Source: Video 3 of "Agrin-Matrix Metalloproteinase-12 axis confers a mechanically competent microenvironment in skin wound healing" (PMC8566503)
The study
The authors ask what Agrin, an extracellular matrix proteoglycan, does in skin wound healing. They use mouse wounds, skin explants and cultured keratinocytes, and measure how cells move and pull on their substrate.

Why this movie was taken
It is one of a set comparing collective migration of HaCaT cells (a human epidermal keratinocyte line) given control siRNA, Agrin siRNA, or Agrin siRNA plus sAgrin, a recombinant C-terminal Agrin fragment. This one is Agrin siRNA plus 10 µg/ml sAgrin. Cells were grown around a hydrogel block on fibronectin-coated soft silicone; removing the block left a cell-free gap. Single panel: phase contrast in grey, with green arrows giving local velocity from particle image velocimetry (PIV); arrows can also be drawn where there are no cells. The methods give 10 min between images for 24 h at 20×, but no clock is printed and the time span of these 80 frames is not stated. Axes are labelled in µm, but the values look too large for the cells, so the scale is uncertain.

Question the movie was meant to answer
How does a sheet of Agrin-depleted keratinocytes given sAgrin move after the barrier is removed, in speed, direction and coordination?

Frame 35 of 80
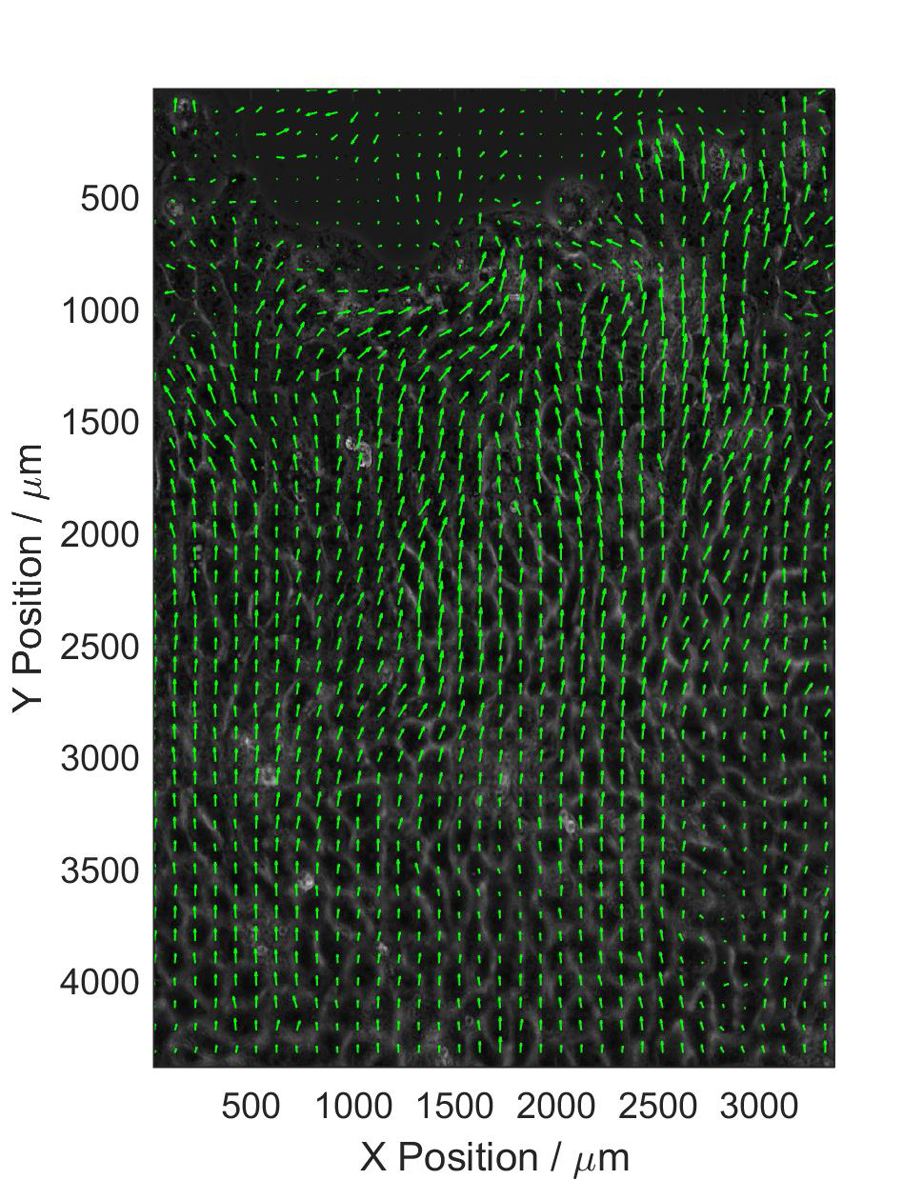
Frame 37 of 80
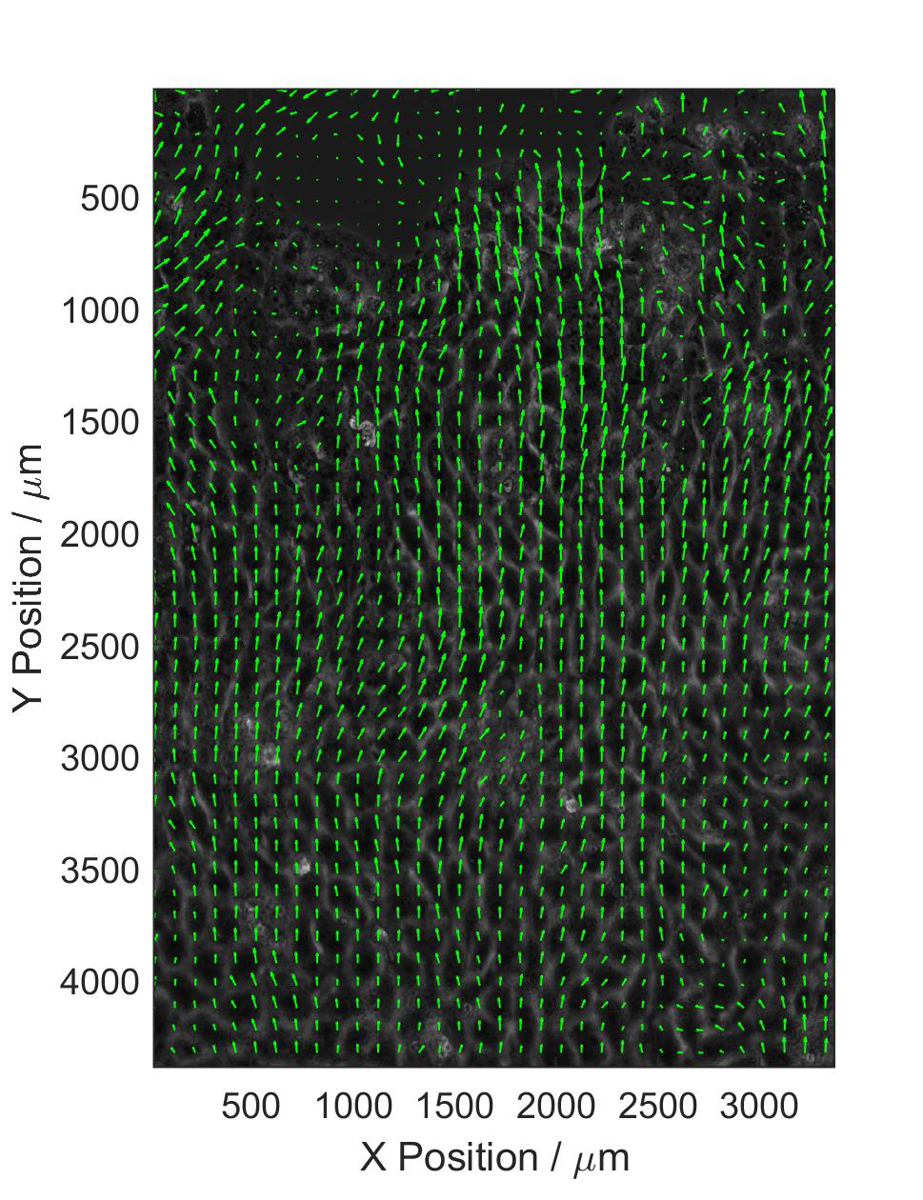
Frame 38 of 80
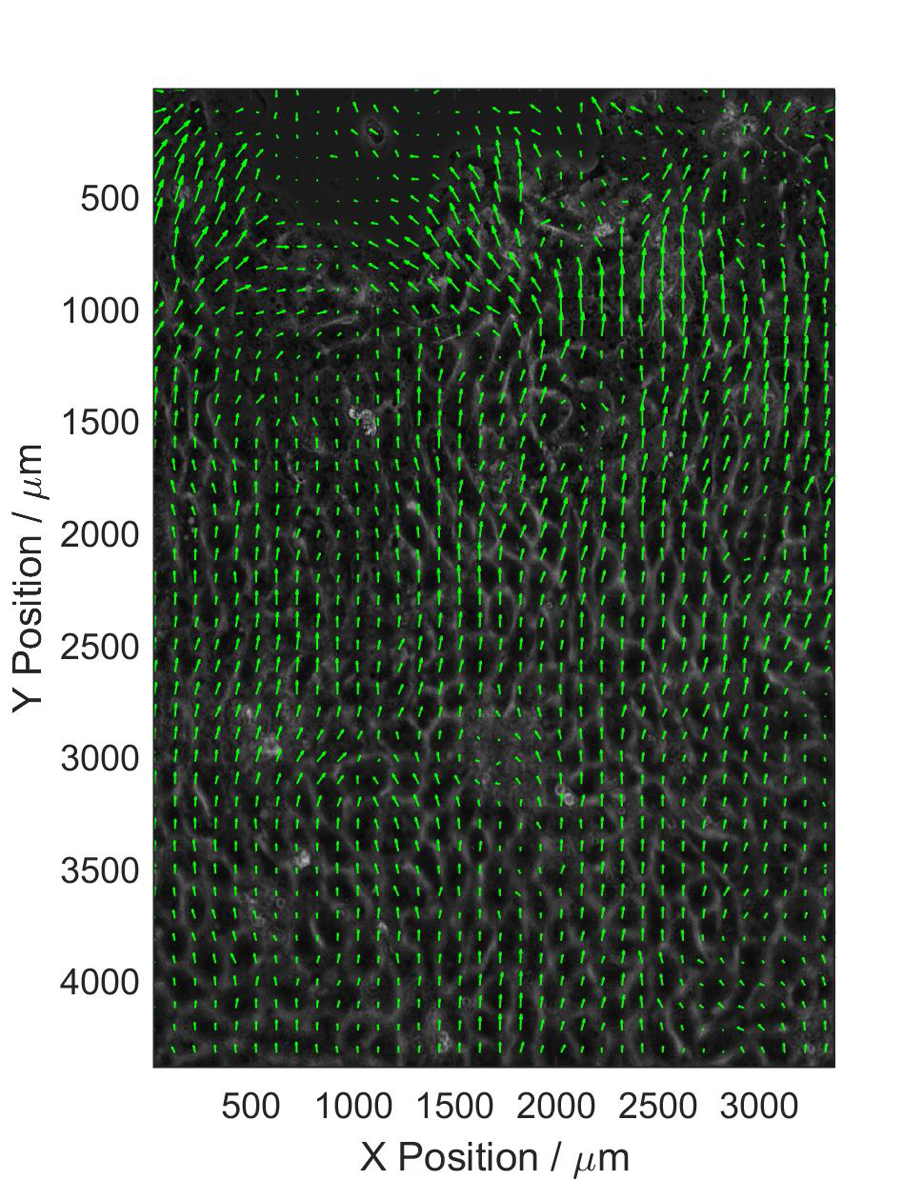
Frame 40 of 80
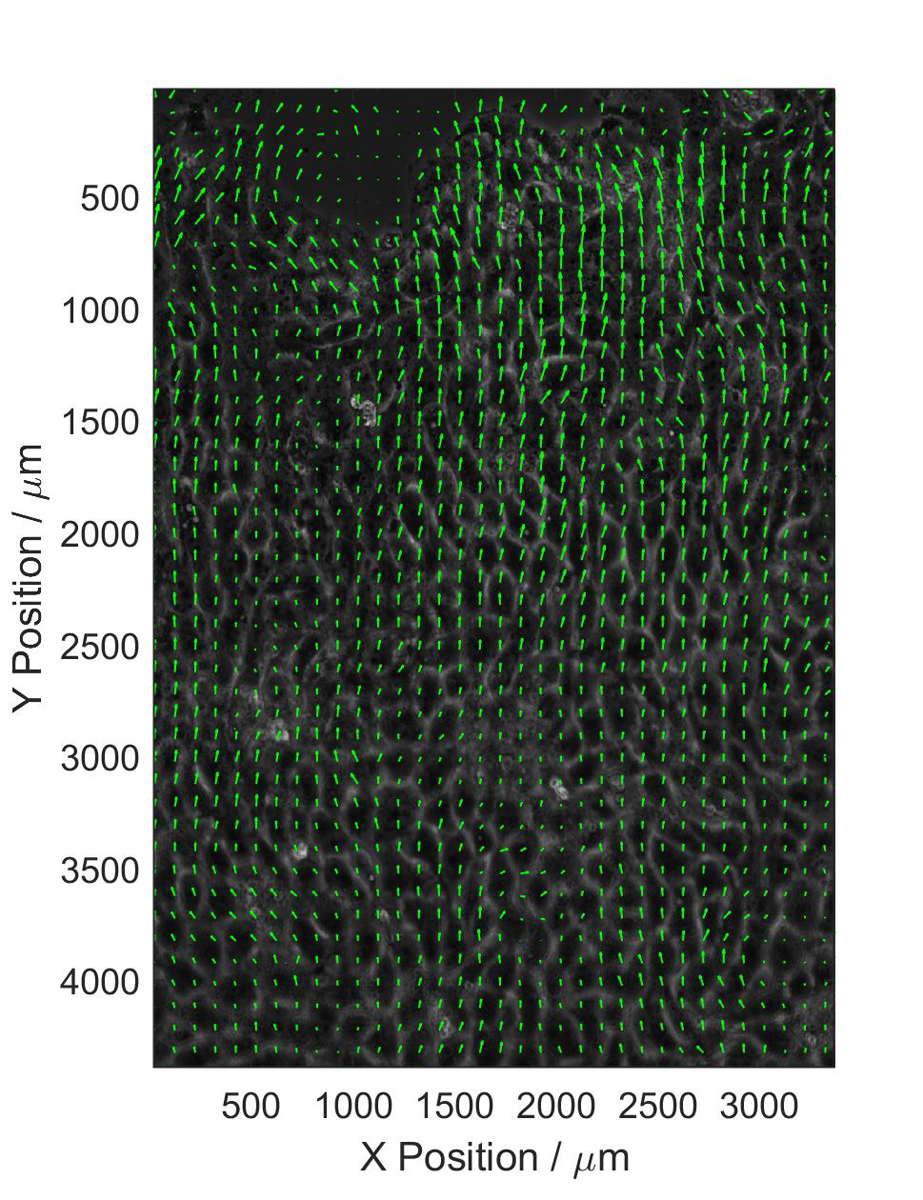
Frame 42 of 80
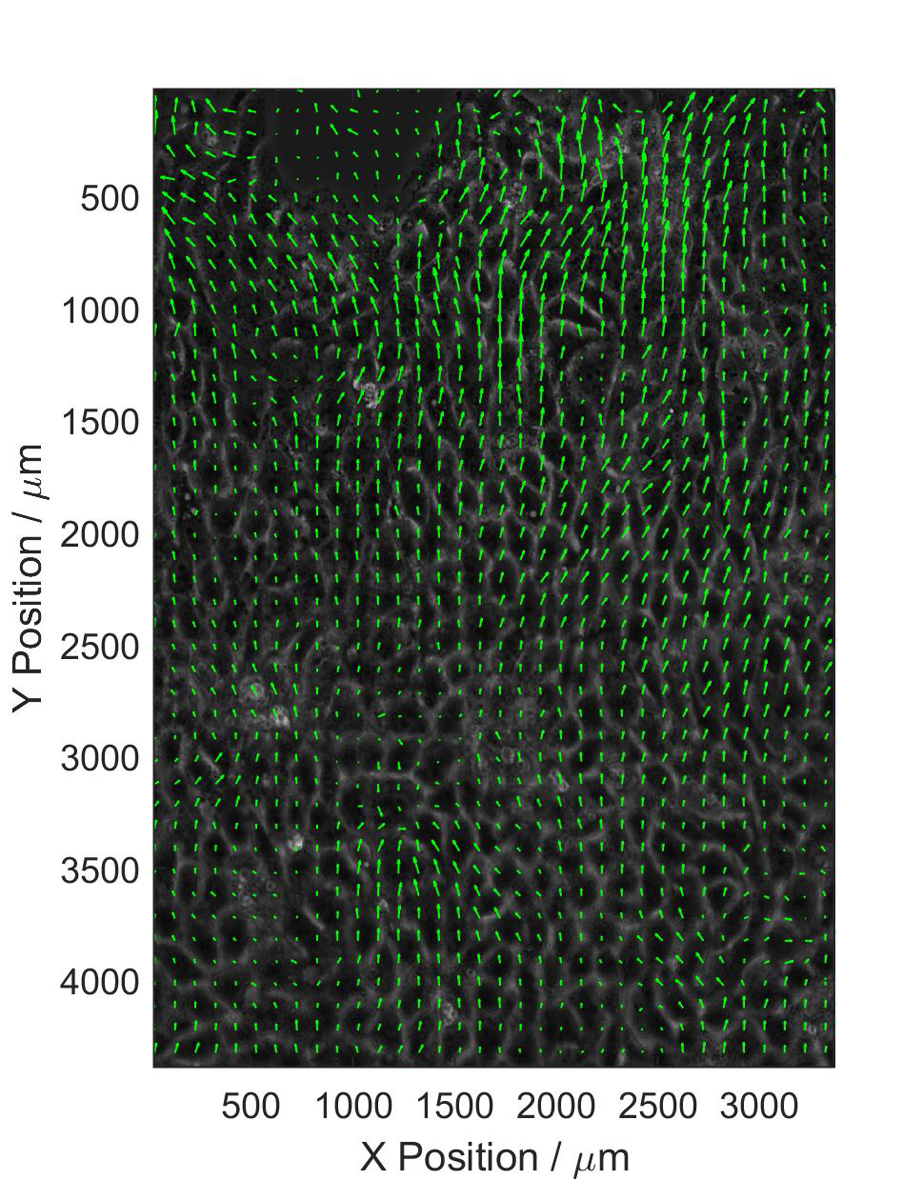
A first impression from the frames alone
Arrest appears to spread from rear to front, the reverse of recruitment. Seen: near frame 38 the deepest tissue has short vectors. The boundary between moving and nearly still tissue then lies progressively closer to the front at frames 45, 52, 57 and 66. A deep-left refractile landmark slows clearly around frames 38-40, while the curled landmark behind the hollow keeps advancing until about frame 48, so the change is not only arrow rescaling. The distance between them grows over this period. The notes record the slowing but not an ordered progression. Inference: after a front-to-rear start, a rear-to-front stop could reflect rear cells becoming stiffer, more adhesive or no longer activated while front cells keep stretching. A fixed speed gradient combined with uniform slowing and a display threshold could look similar.

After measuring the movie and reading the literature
Healing skin-cell sheet comes to rest rear first
In one film of a skin-cell sheet closing a gap, most of the slowing happened at all measured depths at about the same time, but cells far behind the front came fully to rest about six images earlier than cells nearer to it; one of two control films clearly showed the same order, and similar behaviour is published for kidney-cell sheets.

A keratinocyte sheet released from a barrier recruits cells from the edge backwards. The first reader proposed that it stops in the opposite order. I measured motion from the phase image with the arrows masked; the method recovers a known shift and reads about zero in empty gap.

What speaks against the claim comes first. By the reader's own half-speed test, fixed rows in the lower part of the field (y=560-920) halve together at frames 41-44, and the slope with depth is not significant. A fixed profile with uniform slowing explains 99% of the pattern. The two landmarks quoted halve in the wrong order, 47 for the curled and 49 for the deep-left, and barely separate in the stated period. The front-most tracked strips dip early, at 32-34, before recovering.

What survives is narrower. Among rows of equal starting speed, the last part of the slowdown is ordered: one quarter of speed is reached at frame 53 at row 560 and 46 at the deepest row. The rear is earlier than the middle rows in 4 of 4 column blocks, and earlier than the rows ahead of those in 3 of 4. When tissue is followed as it moves, the 3 rearmost of 10 strips halve at 41-43 and the other 7 at 48-51. Two of three deep landmarks also halve early. By frame 48 a front band has stretched 45% and the deepest about 9%.

One of two siControl movies measured, video 4, shows the same order of final arrest, though not of half-speed. In the other, video 1, the middle of the field slows last. The three remaining movies advance little and were not measured. So the order does not require sAgrin, on the strength of one control movie, and its absence in siAgrin sheets is untested.

The best account is that the recruited moving zone shrinks towards the front as the sheet settles. The cause is untested: cell density, division, stiffness, adhesion and signalling were not measured. The deepest band is not compressed along the migration axis, which argues only against compaction by the flow.

The paper, in the passages and figures I read, shows PIV snapshots and mean velocities and does not describe arrest. The kind of behaviour is known: in expanding MDCK discs the inward velocity wave 'retreats' and leaves a growing slow centre (PMC7498264). What is left is a modest new case in HaCaT cells from one movie of this condition and one control.

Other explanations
1. Fixed speed gradient times uniform slowing, seen through a display threshold: accounts for most of the visual impression (99% separable) but not the delays among rows of equal starting speed. As the complete account, about 15%.
2. Fixed-width moving zone carried out of view by the front: at frame 25 tissue about 500 px behind the front moved about 10 px/frame; by frame 43 that depth moved about 4.6, and tracked deep tissue slows first. About 5%.
3. Global event (medium, temperature, meeting an opposite sheet): favoured by the shared start of decline (frames 36-41) and shared half-time; does not give the ordered tail. A meeting outside the field cannot be checked. About 13% as full account.
4. Arrow rescaling, stage drift, splices: the measure does not use arrows, the fixed mark stays put, and the cells vanish only at frame 76, after the period used (consistent with the SDS reference images). Below 2%.
5. A special sAgrin effect: siControl video 4 shows the order without sAgrin (1 movie), so it is not required; siAgrin alone is untested.

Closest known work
Nearest: PMC7498264 (Heinrich 2020, opened). In MDCK discs a radial-velocity wave runs from edge to centre, then 'it retreats, leaving a region of low radial velocity that increases in extent in the center', while edge speed stays high; in large tissues centre speed also falls, in a dense G1 population. Same: front-to-rear recruitment, then a slow zone growing from the rear. Differs: kidney cells, free discs, edge keeps moving; here HaCaT, straight edge, whole visible sheet stops. Left as new: only the cell type and geometry, and the mix of shared half-decline with an ordered tail.
PMC5990758 (Tlili 2018, opened): velocity falls with distance from the front; division leads to jamming and slowing; backward waves. No rear-first arrest in the passages read.
PMC4109844 (Zaritsky 2014, opened): backward waves of acceleration, stretch and directionality; most analyses stop at first contact of the fronts.
PMC7235313 (abstract only, not opened): backward motility-wave model.

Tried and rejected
Half-decline against each fixed depth's own peak: confounded because upper positions peak later as the front arrives. Arrow length as speed: not used, scaling may vary. Texture autocorrelation for cell size: too coarse, no clear gradient. Landmark pair as evidence of order: rejected, 47 and 49 in the wrong order. Late three-frame PIV: noisy from frame 49. Video 1 as a second positive control: rejected, order irregular. The reference windows in the controls were chosen by me after seeing the profiles.

